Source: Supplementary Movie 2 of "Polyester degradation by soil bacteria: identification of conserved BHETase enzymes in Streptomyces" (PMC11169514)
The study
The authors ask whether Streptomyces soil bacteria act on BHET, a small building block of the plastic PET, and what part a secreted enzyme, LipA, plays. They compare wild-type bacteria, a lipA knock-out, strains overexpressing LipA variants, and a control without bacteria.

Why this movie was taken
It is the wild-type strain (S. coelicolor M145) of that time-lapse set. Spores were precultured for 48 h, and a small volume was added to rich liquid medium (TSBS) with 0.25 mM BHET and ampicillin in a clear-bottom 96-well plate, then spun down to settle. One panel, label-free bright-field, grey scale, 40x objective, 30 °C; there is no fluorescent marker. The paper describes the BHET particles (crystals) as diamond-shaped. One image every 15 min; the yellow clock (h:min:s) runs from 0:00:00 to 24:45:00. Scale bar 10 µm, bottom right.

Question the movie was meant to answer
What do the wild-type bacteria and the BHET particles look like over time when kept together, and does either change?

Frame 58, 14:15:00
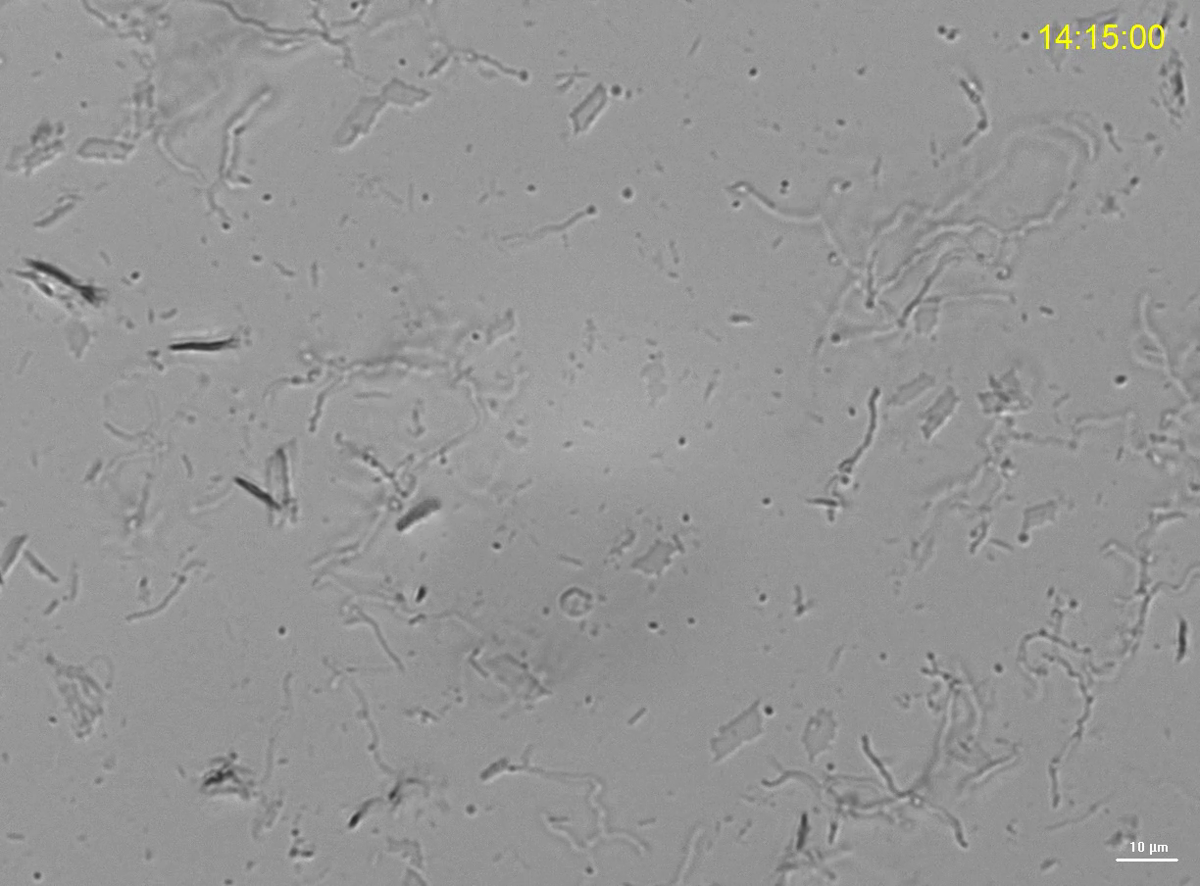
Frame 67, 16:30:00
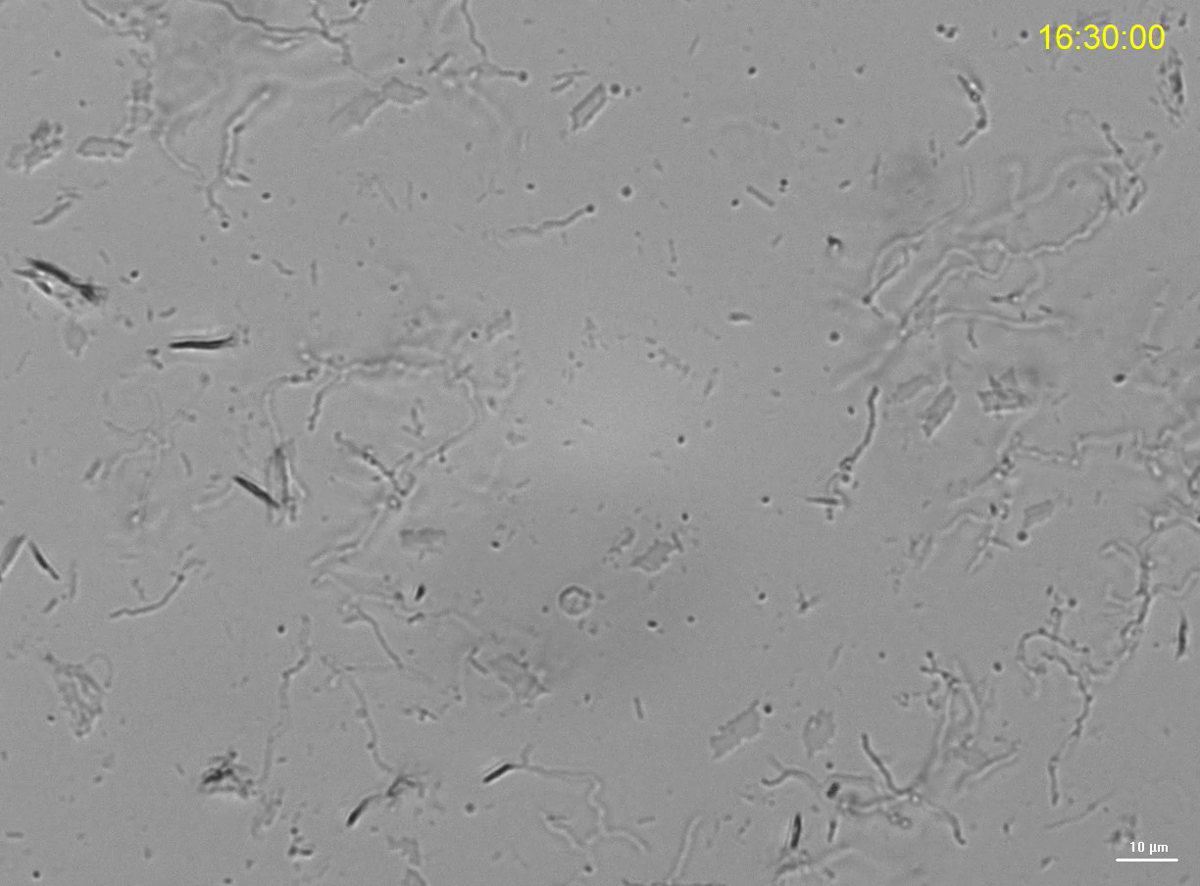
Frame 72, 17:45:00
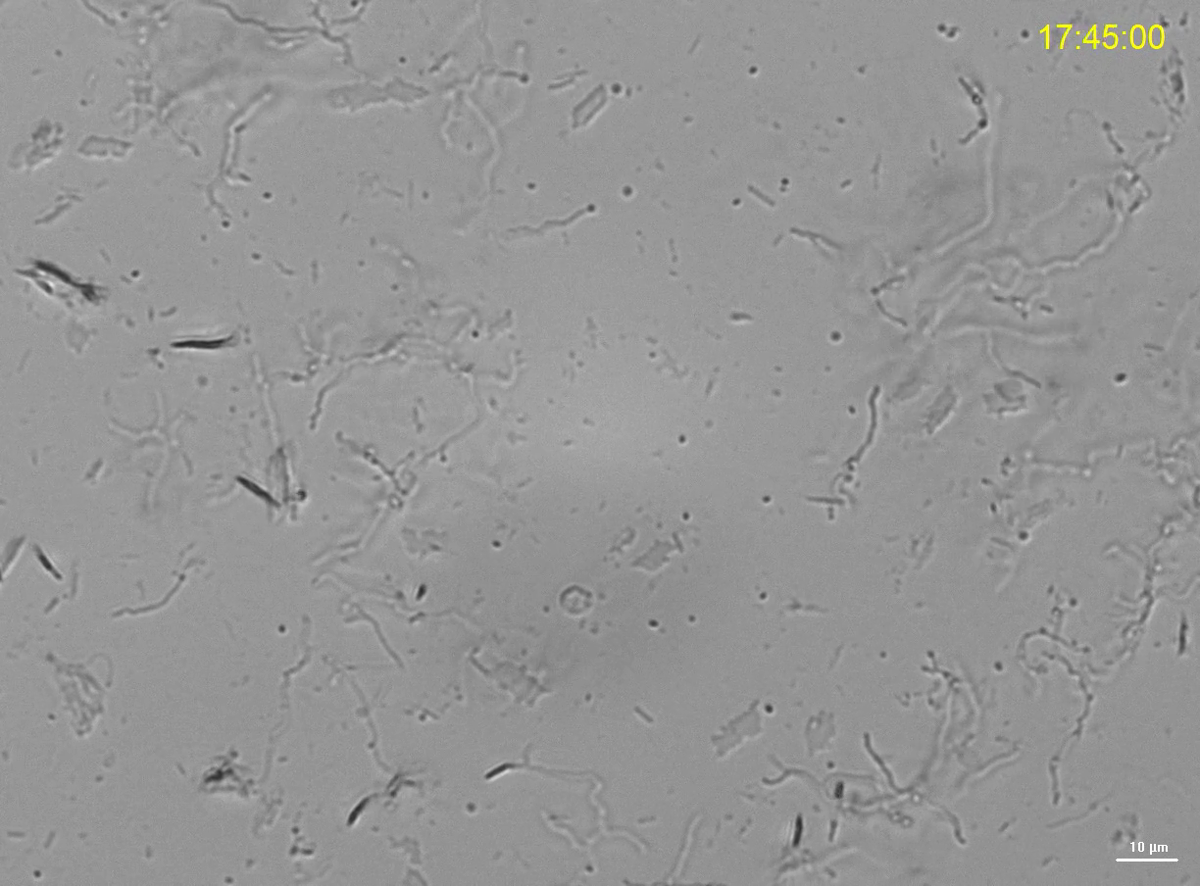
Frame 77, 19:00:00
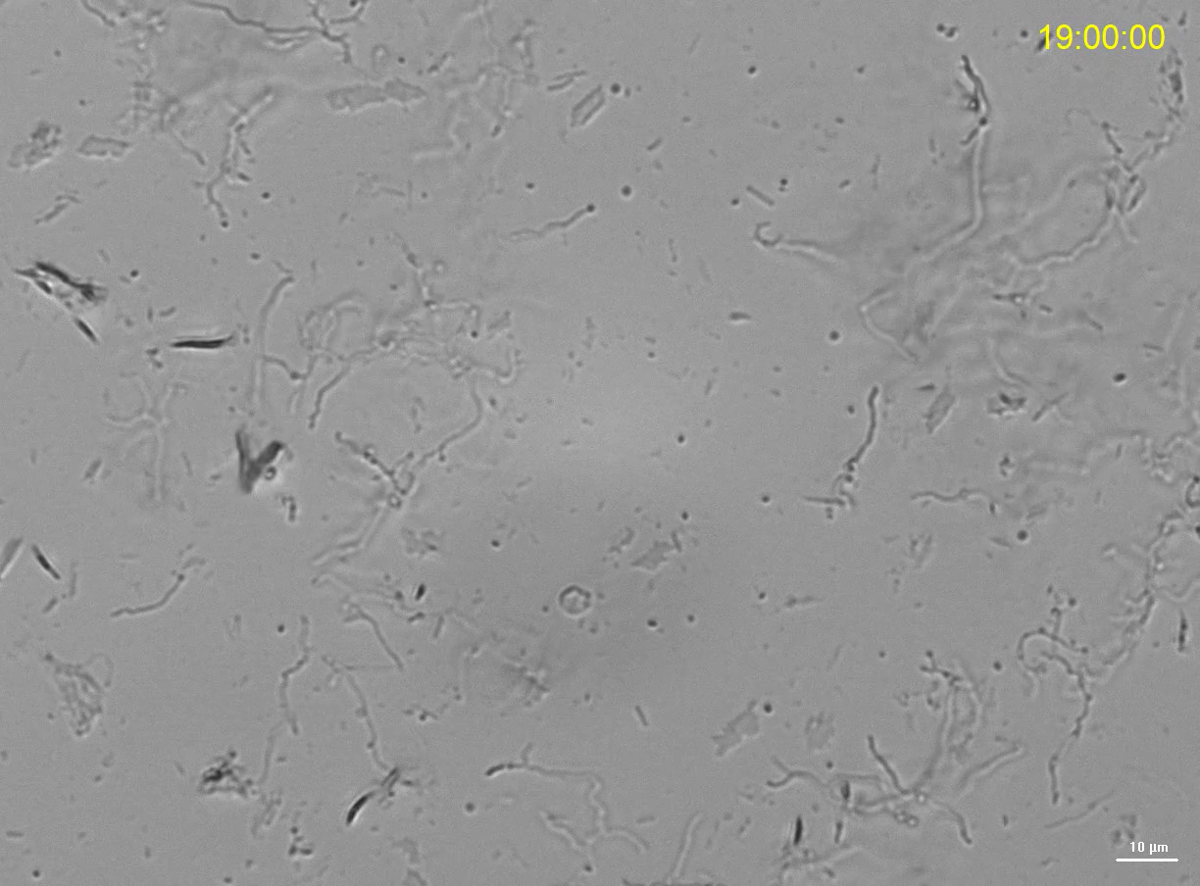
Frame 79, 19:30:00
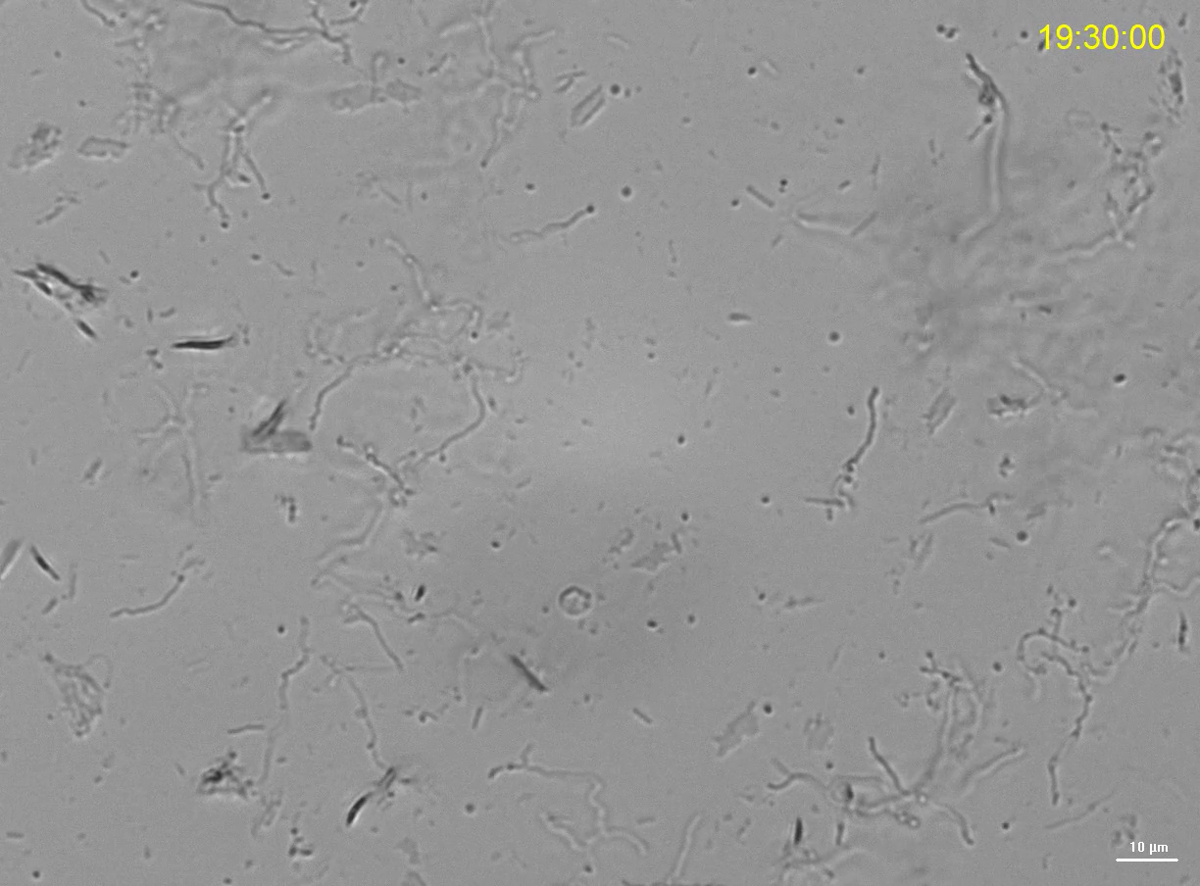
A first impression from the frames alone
A hypha reaches a crystal pair, a small curl appears at the crystal base, the hypha straightens, and the pair is then dislodged. Seen: a curved hypha comes down from the centre-left mycelium and reaches the upright plate by about 15:30 (frame 63). By 17:30 (frame 71) it is straight and a small dark ring-like body sits at the plate's base. By 18:15 its upper end has advanced beyond its former crossing point. By 19:00 the pair, which had barely moved for over 18 h, has jumped into a V and then topples by 19:30. Inference: a tip growing under or around the plate may have coiled and pushed against the floor, so the hypha loaded like a strut and levered the crystals loose. The background gives hyphae no mechanical role, yet this would expose new BHET surface. A jolt or liquid motion is the main alternative, especially for the toppling.

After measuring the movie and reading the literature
Crystal pair shifts after a bacterial filament arrives
A thread of a soil bacterium grew along a pair of crystals of a PET building block, ended in a small ring beside them, and about two and a half hours after the ring appeared the pair jumped and carried the ring along, but whether the thread caused the jump was not tested.

What was not tested comes first: nothing here proves that the hypha caused the jump. The movie has no depth, one image per 15 min and no cut hypha, and I did not count contacted against uncontacted crystals.

What is seen is one crystal pair. A Streptomyces hypha touches its upright plate at 15:00-15:15, grows along it and emerges at the base by 16:30. The tip then turns into a dark ring, so the ring is read as the hypha's own end. A straight outgrowth extends up-left, and the ring creeps up the plate. The dark bar is steady within 0.25 px until frame 72. At 19:00 the pair jumps, the ring goes with it, and debris at its old base stays. By 19:30 the pair lies on its side and the hypha has left the focal plane. There was no whole-field jolt.

Is this more than coincidence? In close-ups, five crystals in three movies tip or shift after a hypha touches them: this pair, another wild-type crystal, two in ΔlipA and one in S3. I chose them because they moved. In tracking, 0 of 18 control crystals shifted 5 px or more, against 1, 6, 4 and 10 of 18 in ΔlipA, S3, S5 and S7. With only well-held tracks this shrinks to 7 of 72 against 0 of 18. A cruder frame-to-frame score found no quieter control (10 of 31 patches flagged). One control crystal outside the tracked set tipped and rotated without bacteria, a loose wild-type bar rocked for hours, an eroded crystal stood up one frame after this jump, and one touched ΔlipA crystal stayed put.

I therefore put hyphal force as a contributor at about 60%, and erosion or spontaneous tipping at about 35%. The strut and lever version stands at about 15%: the ring is beside the plate and moves in the jump direction, so dragging fits as well.

The source text reports roughening and disappearance. Its Fig. 5 shows the S3 diamond tilted and moved, without comment. The nearest work I opened, on soil chips, describes microbes, mainly fungi, rearranging soil minerals. What is left as new is the view of single Streptomyces hyphae beside moving substrate crystals. The modest practical point is that a crystal which tips or moves could be misread as one that degraded.

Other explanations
1. Erosion plus spontaneous tipping, rocking or convection, the hypha a bystander (about 35%). FOR, seen: a control crystal (about x 530, y 470) turns on edge at frame 69 and then rotates with no bacteria; a loose wild-type bar (425,515) has 16 flagged changes from frame 21 on; an eroded crystal (500,668), among hyphae, stands up at frame 78, one frame after this jump. AGAINST: this bar was fixed to sub-pixel precision until frame 72, and the ring goes with the pair.
2. Stage or plate jolt (under 5%). No field shift at frames 77 or 79; seven crystals unchanged.
3. Lift or drift of the whole mycelium pulling a tethered hypha and the pair: a form of the main explanation, not separable from tip pushing. Side link drifts and loops above it change.
4. Ring is a loose particle (about 5%): it appears exactly at the advancing tip.
5. Hypha in a plane above, no contact (about 10%, part of rival 1): the hypha is slightly out of focus, but ring and crystals move together.

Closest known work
PMC8292388 (opened at passages), nearest opened: soil chips. Same: microbes, especially fungi, alter pore space and mineral distribution, and ciliates push aggregates. Differs: fungi, protists and water flow; no Streptomyces; no crystal of a substrate. Left as new: single-hypha views of Streptomyces beside moving BHET crystals, cause untested.
PMC11169514 (source, opened at passages): same movies; degradation only.
PMC6613077 and PMC7481688 (not opened): fungal hyphae at obstacles or in confinement. PMC12886323 (not opened): root hairs pushing an elastic obstacle until buckling.
Four searches gave no report of Streptomyces moving crystals; that is a limited search.
Correction: the first version of this report named PMC7688488. It came from no search and is withdrawn.

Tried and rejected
Frame-to-frame NCC events in the other movies were rejected as a count: 10 of 31 patches in the control were flagged, against 6 of 35 in ΔlipA, 17 of 35 in S3, 10 of 35 in S5 and 24 of 35 in S7. By this measure the control is no quieter than ΔlipA or S5. Hourly tracking of stronger crystals replaced it; it excludes crystals near the border, including the rocking control crystal and the tipped ΔlipA diamonds. This choice was made after seeing a check. Stage jolt rejected. Loose-particle ring rejected. Not run: contact-matched counts, contact versus crystal loss. Not possible with these data: z position, fast sampling, laser cutting, flow tracers.

